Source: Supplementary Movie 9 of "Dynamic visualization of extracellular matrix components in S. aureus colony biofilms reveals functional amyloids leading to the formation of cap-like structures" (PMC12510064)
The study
The authors grow S. aureus colonies on agar, with or without the optotracer EbbaBiolight 680 (Ebba680), a dye that fluoresces red when it binds its targets, and follow colony growth and matrix by time-lapse microscopy.

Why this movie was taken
It is the no-dye control for the agr mutant. Strain SH1001 (SH1000 agr::tet, lacking the agr quorum-sensing system) grows on plain tryptic soy agar without Ebba680. A 10 µl drop of exponential-phase culture was placed centrally on the agar in one well of a 6-well plate at 37 °C. An automated microscope (1.25x objective) stitched 8x5 tiles of the whole well every 30 min for 24 h, in brightfield (grey) and a red fluorescence channel. The legend does not say whether the red channel is overlaid here; the sample frames look grey only. For a similar well image, the paper calls regular white dots reflections (optical artefacts). Clock h:mm:ss, 0:00:00 to 21:30:00 in the usable frames. Scale bar 10000 µm.

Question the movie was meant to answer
How does the drop-inoculated area look over time without the dye, and is there any red signal?

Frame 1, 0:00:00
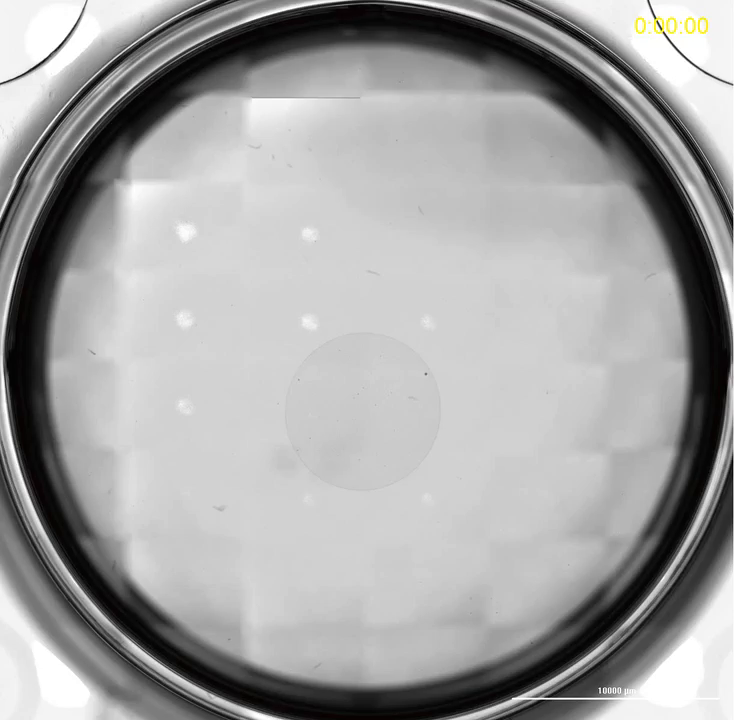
The system is a founding population of *Staphylococcus aureus* that will build a colony biofilm on nutrient agar. The cocci lack flagella, so the colony should expand mainly as dividing cells push neighbours outward, fed by nutrients diffusing up through the agar and oxygen from the air above. In other work, colonies hold together through surface proteins, polysaccharide, extracellular DNA and secreted proteins such as the phenol-soluble modulins (PSMs), which can form amyloid fibrils (PMC3369951). The agr system normally senses a secreted peptide at high density, then lowers many surface proteins and raises secreted proteases (PMC2329812), toxins and PSMs. SH1001 lacks agr, so its cells can crowd without making that switch. With no Ebba680 in the agar, the movie tests what this mutant's growth looks like by itself and whether it gives any red signal without the dye.

At time zero the bacteria are a thin inoculum. The 10 µl drop has wetted a nearly circular patch about 7.6 mm across, only slightly darker than bare agar and bounded by a fine rim, probably the liquid's edge, perhaps with some cells gathered there. Single exponential-phase cells are too small to resolve, but a dozen or so dark specks already dot the patch, the largest near its rim; these may be clumps of cells carried in with the drop, or debris. No continuous colony mass is evident yet, and no red signal is visible.

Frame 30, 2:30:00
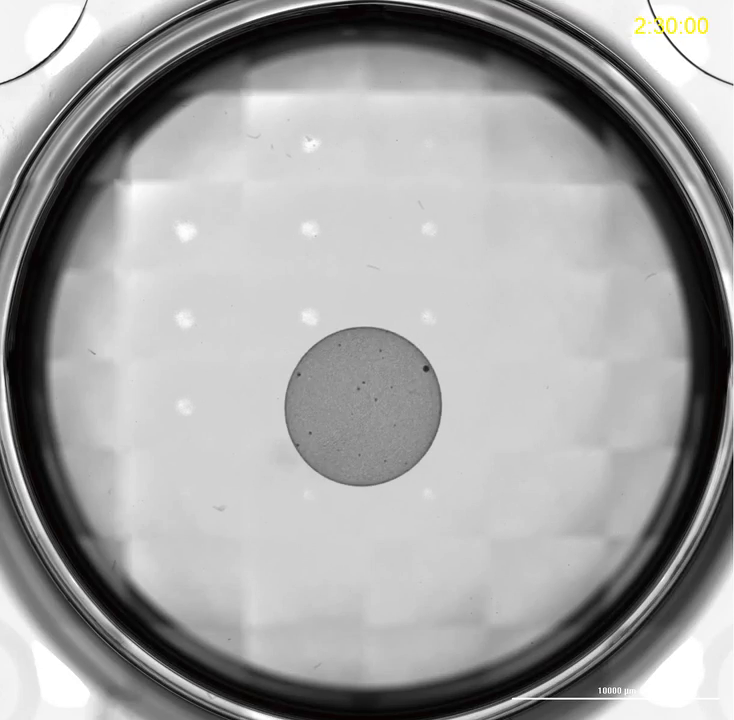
The founding cells are multiplying where they landed, turning a thin inoculum into a continuous lawn. The patch darkens slightly by 0:30 and then steadily to 2:30, because more cells scatter and block more of the transmitted light. This early start fits exponential-phase cells with little lag. In rich medium at 37 °C *S. aureus* can double about every 30 min, which would allow some five doublings here. The diameter stays near 7.6 mm until about 1:30 and then gains only some 0.05 mm by 2:30, so most new cells are probably filling gaps and beginning to stack, with outward pushing only just starting.

The rim is densest, perhaps because drying carried extra cells there or because edge cells draw on unused agar outside. The specks inside the patch have darkened and the largest has widened, whereas a similar speck on the bare agar just outside has not. Those inside are therefore probably clumps from the inoculum growing as microcolonies rather than debris. Clumping alone cannot be credited to agr loss. No red signal is visible.

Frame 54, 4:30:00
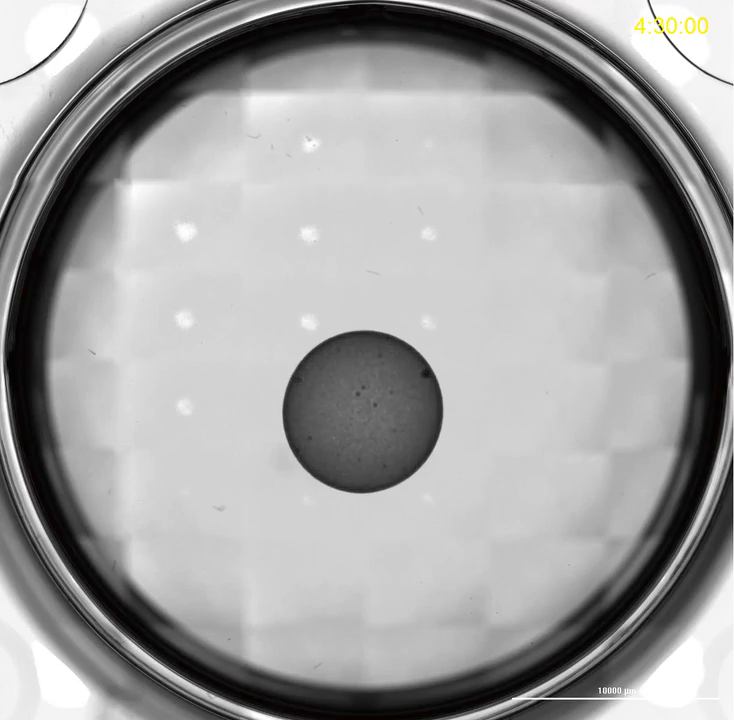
The lawn is thickening into a true colony, with cells piling up across the whole patch and fastest in its outer zone. Transmitted light falls at every time point from 2:30 to 4:30, so division and stacking continue without an obvious pause. The fine dark rim becomes a broad band grading inward. That fits edge cells growing faster by drawing on agar no neighbours are using, but the darkest line still sits where the drop's rim dried, so extra founders left there by drying could equally have given the rim a head start.

Outward growth is now clear: the diameter rises from about 7.6 to 7.8 mm, an edge advance of roughly 35 µm per hour and quickening from the near standstill of the first hours, as expected for non-motile cells pushed by division once the rim is crowded. Most smaller microcolonies lose contrast as the surrounding lawn catches up and probably merges with them, while the largest one near the margin and the central cluster stay distinct. Cell density is now probably high enough for agr signalling in a wild type, but this movie cannot show what its loss changes. No red signal is visible.

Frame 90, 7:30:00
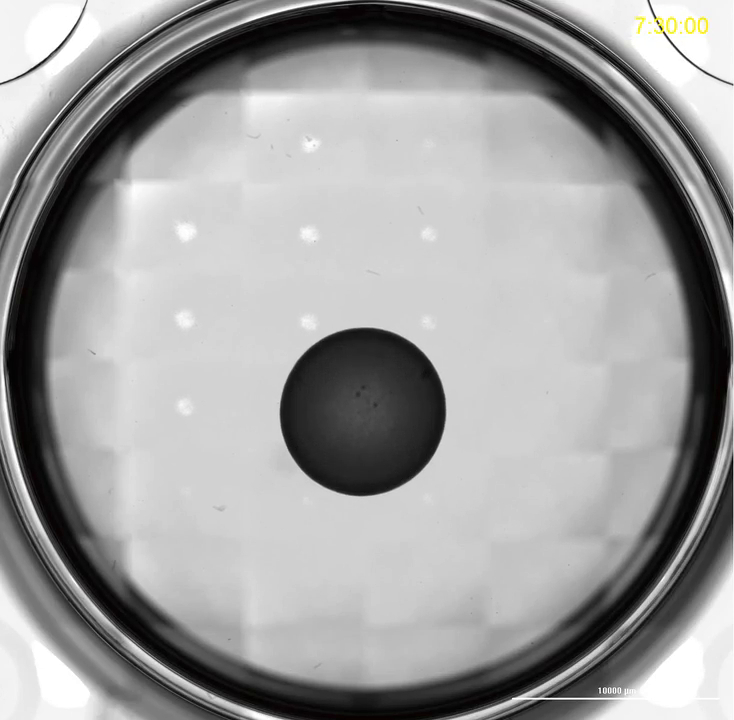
The colony is moving from filling its footprint to growing as an expanding mass that is densest near the rim of the original drop. Transmitted light keeps falling everywhere through 7:30, most in the outer zone, and the dark peripheral band widens inward until only a paler core remains. The darkest ring has not travelled with the edge: it stays at the old drop rim, while the newest margin, now about 0.3 mm beyond it, forms a slightly thinner or looser fringe. Drying may have left more founders at that rim, or rim cells may have stacked fastest early on with unused agar beside them; the ring's fixed position suits either. Oxygen is probably running short deep in the pile, pushing buried cells toward slower, fermentative growth. Dimming is not proportional to cell number in so dense a layer, so growth rate cannot be read from it.

The diameter rises from about 7.8 to 8.0 mm, an edge advance of roughly 43 µm per hour. The margin stays smooth and round, so cells push outward evenly. Fine mottling and most microcolonies disappear into the thickening lawn, while a central cluster and the largest microcolony near the margin stay distinct. No red signal is visible.

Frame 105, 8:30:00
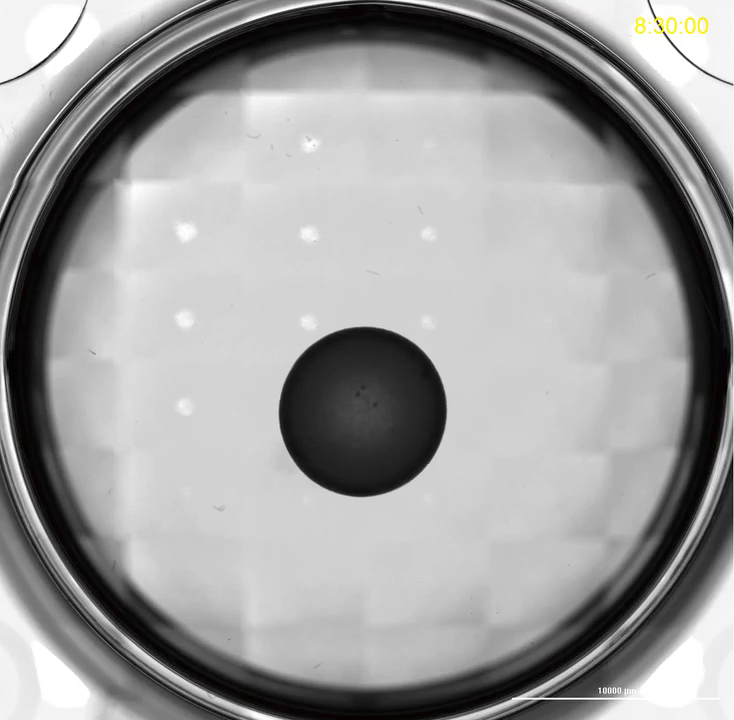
The colony continues the same growth, gaining cell mass while creeping outward. Its diameter rises from about 8.0 to 8.1 mm in the hour, an edge advance of roughly 40 µm per hour. That is indistinguishable from the earlier pace, so expansion has neither clearly sped up nor stalled. Only cells near the margin can turn division into outward movement; those farther in probably add mostly to thickness.

Transmitted light falls a little further and the pale core dims, so central cells are probably still accumulating, though the centre remains the most transparent part. The largest microcolony, near the margin, is losing contrast against the dense outer zone but can still be made out, while the central cluster persists. The margin stays smooth, with no sectors or outgrowths, and no red signal is visible.

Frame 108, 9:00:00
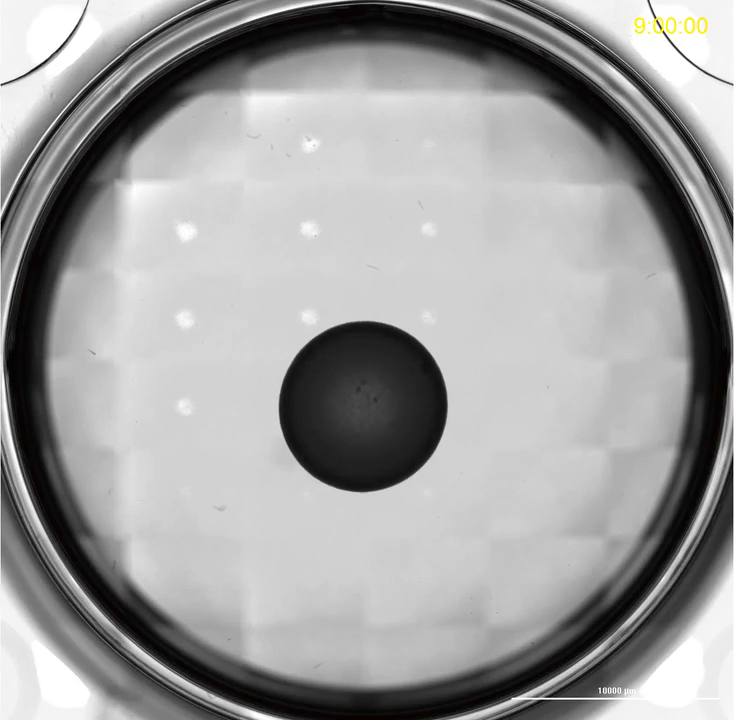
The colony keeps growing with no new behaviour in this half hour. Its diameter gains about 0.04 mm, to nearly 8.2 mm, which fits the earlier edge advance of roughly 40 µm per hour but is too small to show whether expansion is speeding up or slowing. The colony's apparent displacement across the well is a stitching shift, since nearby marks on the agar move with it; these non-motile cells have not migrated.

The cells keep the same arrangement, with a dense outer zone and a more transparent centre where the clustered microcolonies remain. One of them looks fainter, but a single frame cannot separate burial by neighbouring growth from tile blending. Transmitted light still falls by several per cent over most of the colony, so cells, matrix or both are probably still accumulating, although in so opaque a layer the amount cannot be judged. The margin remains smooth and no red signal is visible.

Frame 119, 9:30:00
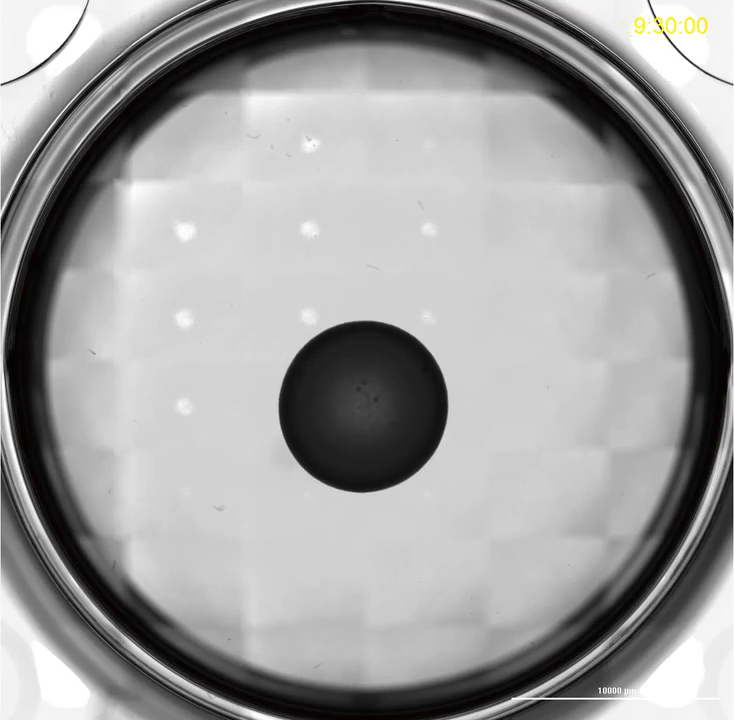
The colony keeps creeping outward at about its earlier pace, with no visible reorganisation in this half hour. Its diameter gains about 0.04 mm and is now about 8.2 mm. That fits an edge advance near 40 µm per hour, though one interval is too short to show any change in rate. Because the margin stays evenly round, marginal cells are probably still dividing and pushing onto unused agar at similar rates all the way around, without a faster-spreading sector.

The interior keeps its dense outer zone and more transparent centre. The central microcolonies are all still distinguishable. The one that looked fainter at 9:00 remains weaker than at 7:30 while its neighbours change little, so growth of the lawn around or over it is probably starting to hide it. Transmitted light falls slightly again, most outside the core, which favours continued slow thickening over arrest of the inner cells. No red signal is visible.

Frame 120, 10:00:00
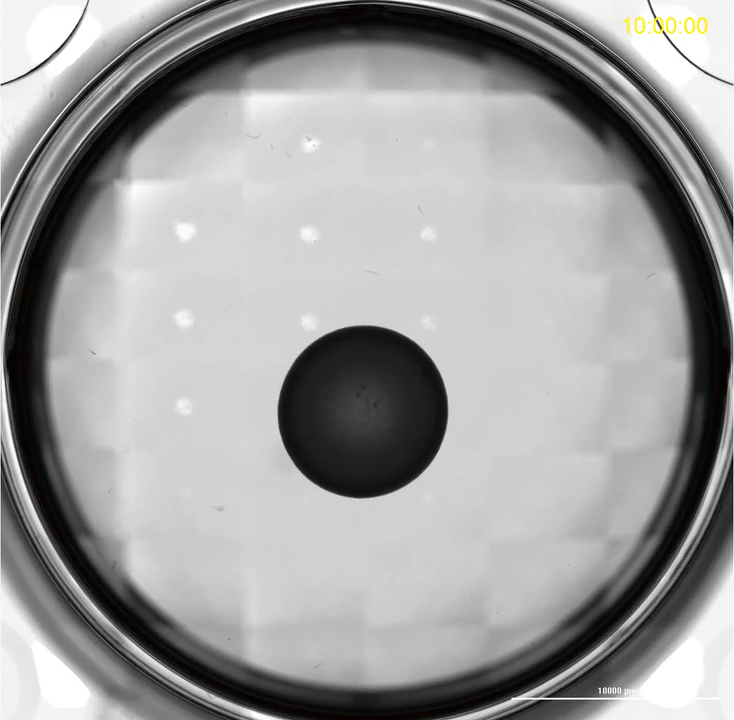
The colony is still creeping outward and thickening, with no new behaviour in this half hour. Its diameter gains about 0.04 mm and stays near 8.2 mm. Since 7:30 it has widened from about 8.0 mm, an average edge advance of roughly 40 µm per hour with no acceleration. Colonies of other non-motile bacteria often advance at a near-constant pace because only a narrow rim pushes outward. That rim was long thought to be set by nutrients, but in *E. coli* work it is set mechanically: interior cells tip upright and add to height instead, and nutrients at the edge are not limiting (PMC6411370, PMC12106844). Round cocci cannot tip in that way, but crowded inner cells may likewise be forced to stack. The colony's apparent move across the well is again a stitching shift shared by nearby marks.

The central microcolonies keep their number and spacing, so the inner cells are not visibly flowing apart. The pale core dims only by a few per cent and the zone around it slightly more, so thickening probably continues, but slowly. The margin stays smooth, and no red signal is visible.

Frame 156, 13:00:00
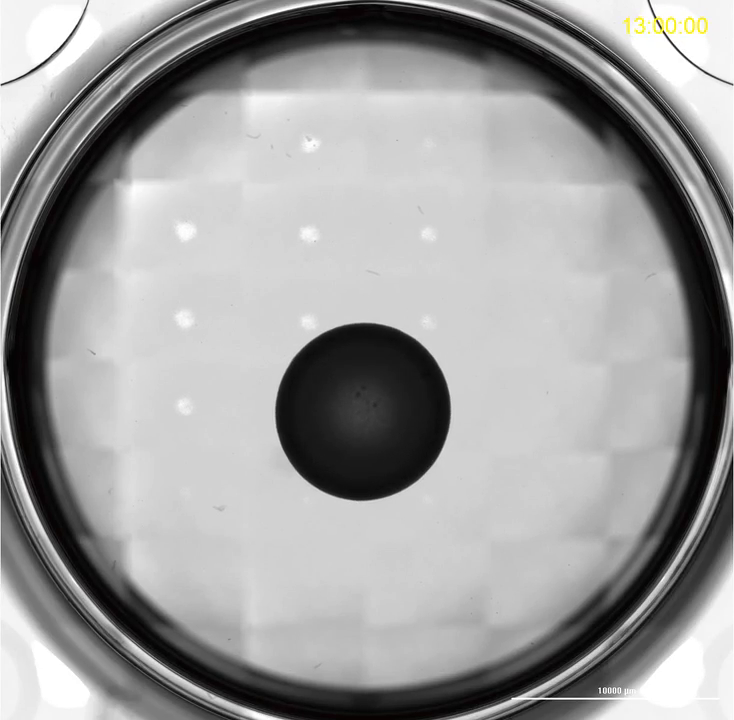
The colony is still gaining cells both at its edge and within its mass, so growth has not stopped by 13:00. Its diameter rises gradually from about 8.2 to 8.5 mm, an edge advance near 40 µm per hour, similar to the earlier pace. All sides advance about equally and the margin stays smooth, as expected if marginal cells everywhere still reach unused nutrients. The new growth forms a fringe about half a millimetre wide, lighter than the dark ring at the old drop rim, so these youngest cells probably lie in a thinner layer sloping down to the agar.

Transmitted light also falls gradually, by about 10% in the core and nearly a quarter farther out, leaving a smaller pale core. This favours continued thickening, although secreted matrix or changes in cell packing could also reduce transmission. Inner growth is probably slowing as oxygen and nutrients run short, but opacity cannot measure that. The central microcolonies keep their spacing, and the large one near the margin lies about as far from them as at 2:30, although the colony's radius has grown by about a tenth. The interior is therefore not stretching with the colony; only the outermost cells move outward. No red signal is visible.

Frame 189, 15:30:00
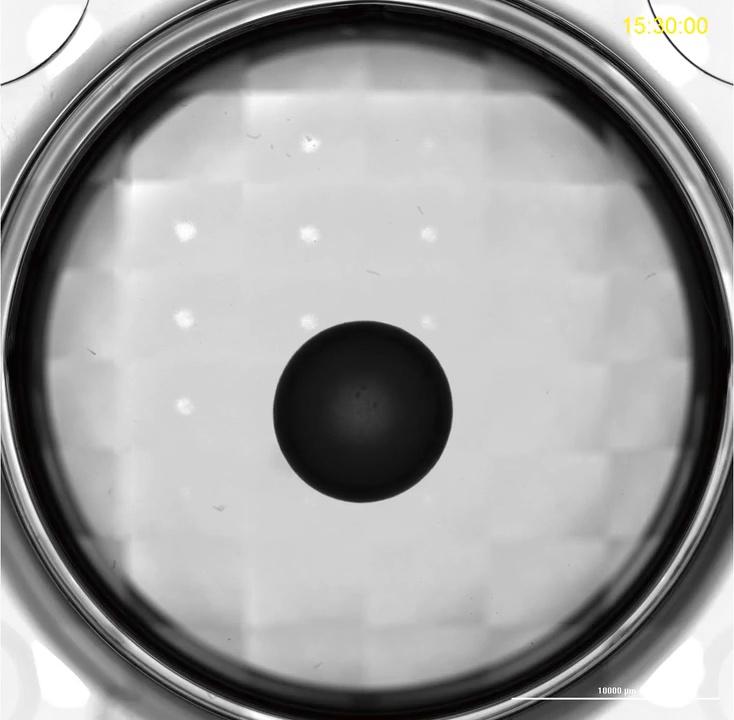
The colony keeps expanding steadily, so the cells at its margin are still dividing and still reach usable nutrients at 15:30. Its diameter rises gradually from about 8.5 to 8.7 mm, an edge advance of roughly 40 µm per hour, with no clear slowing since 10:00. The large marginal microcolony has still not moved outward, yet the edge is now about 0.9 mm beyond it instead of 0.3 mm at 2:30. This supports an actively pushing rim at the edge, although it does not say whether nutrients or crowding set that rim's width.

Inside, transmission falls a little more, chiefly outside the core, and the pale core and central microcolonies persist. Inner cells have probably slowed for lack of oxygen or nutrients, but a layer this opaque could hide further thickening.

The margin stays smooth and advances evenly. In other work, PSMs under agr control let *S. aureus* spread at about 100 µm per minute on very soft, wet agar, but not on 1.5% agar (PMC4850448). An agr mutant makes few of them, and the pace here is over a hundred times slower, so growth by pushing alone is plausible. This movie by itself has no wild type for comparison. No red signal is visible.

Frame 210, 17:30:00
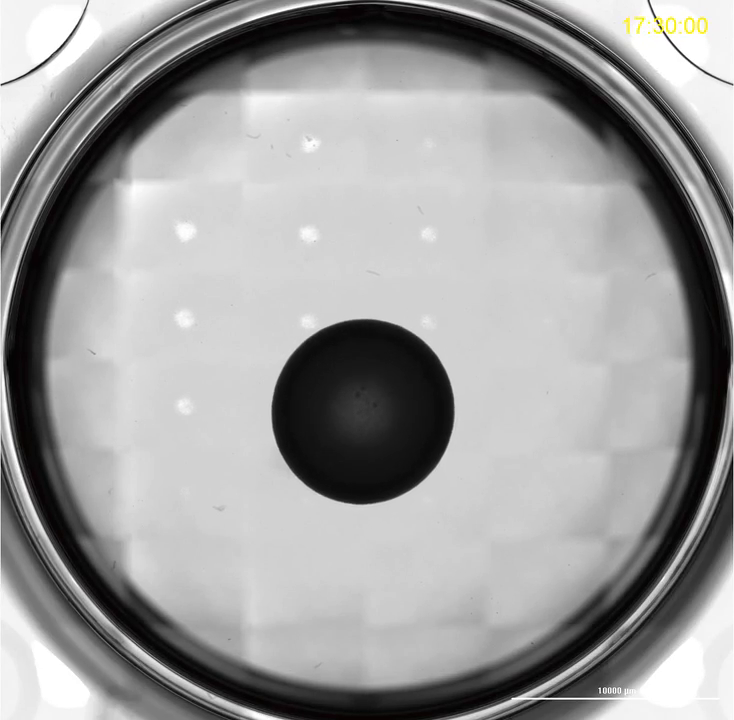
The marginal cells are still pushing the colony outward, so nutrients and oxygen at the edge have not run out by 17:30. The diameter rises from about 8.7 to 8.8 mm, a mean edge advance of slightly under 40 µm per hour. This matches the earlier pace within error, with equal gains on all sides and a smooth margin.

If the edge cells double every 30–120 min, a strip only about 30–120 µm wide could supply that advance by pushing sideways. This is a rough estimate that ignores upward growth, but it shows how few of the colony's cells need to drive its spread.

Transmitted light falls only slightly more, by a few per cent in the core and a little more around it, and the central microcolonies keep their positions. Inner cells have probably slowed, perhaps also because acids from fermentation build up, though opacity could still hide slow thickening. The mass shows no visible collapse, clearing or dispersal, and no red signal is visible.

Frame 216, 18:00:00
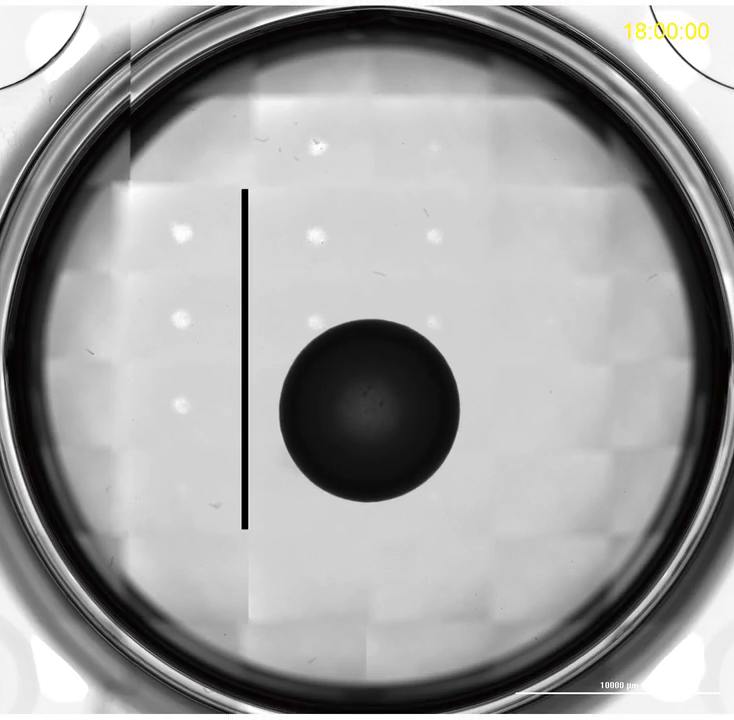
The colony shows no measurable biological change in this half hour. It looks slightly smaller, but the scale bar shrinks with it because this stitched image is scaled differently. Measured against the bar, its diameter stays about 8.8–8.9 mm. At the earlier pace of roughly 40 µm per hour, the edge would advance only about 20 µm in 30 min, less than one pixel, so the marginal cells could still be dividing and pushing outward without it showing. The frame supports neither contraction nor arrest. The black bar beside the colony is a gap between misaligned tiles, not bacterial growth.

The central microcolonies keep their number and spacing, and the slightly more transparent core persists, so cells in the middle show no visible rearrangement or clearing. The margin also stays smooth, giving no sign of dispersal or a faster-spreading sector. No red signal is visible.

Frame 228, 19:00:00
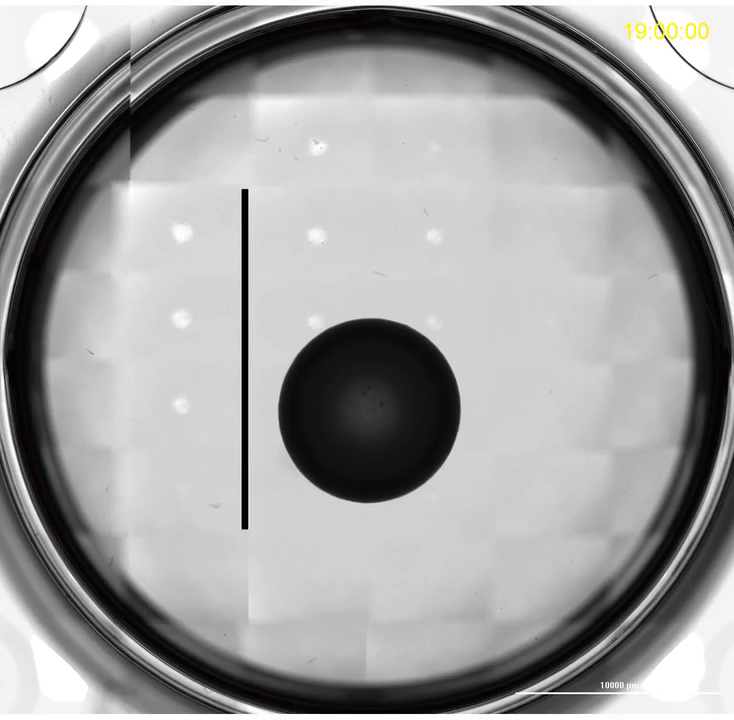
The marginal cells are still dividing and pushing the colony outward at 19:00. This answers the question left by the last note: the apparent standstill at 18:00 was not growth arrest. The diameter gains about two pixels, from roughly 8.8–8.9 to 8.9–9.0 mm, an edge advance near 40 µm per hour. Both ends of this hour are stitched alike and marks on the agar stay in place, so even this small gain is probably real. It appears on opposite sides, which fits outward pushing all round rather than sliding of the mass.

The pace is close to that seen since 7:30, so the agar just outside probably still supplies the edge cells, despite nutrient use and acid from the crowded interior. Inside, the pale core and central microcolonies hold their pattern, with no sign of clearing; opacity could still hide slow thickening or cell death balanced by division. No red signal is visible.

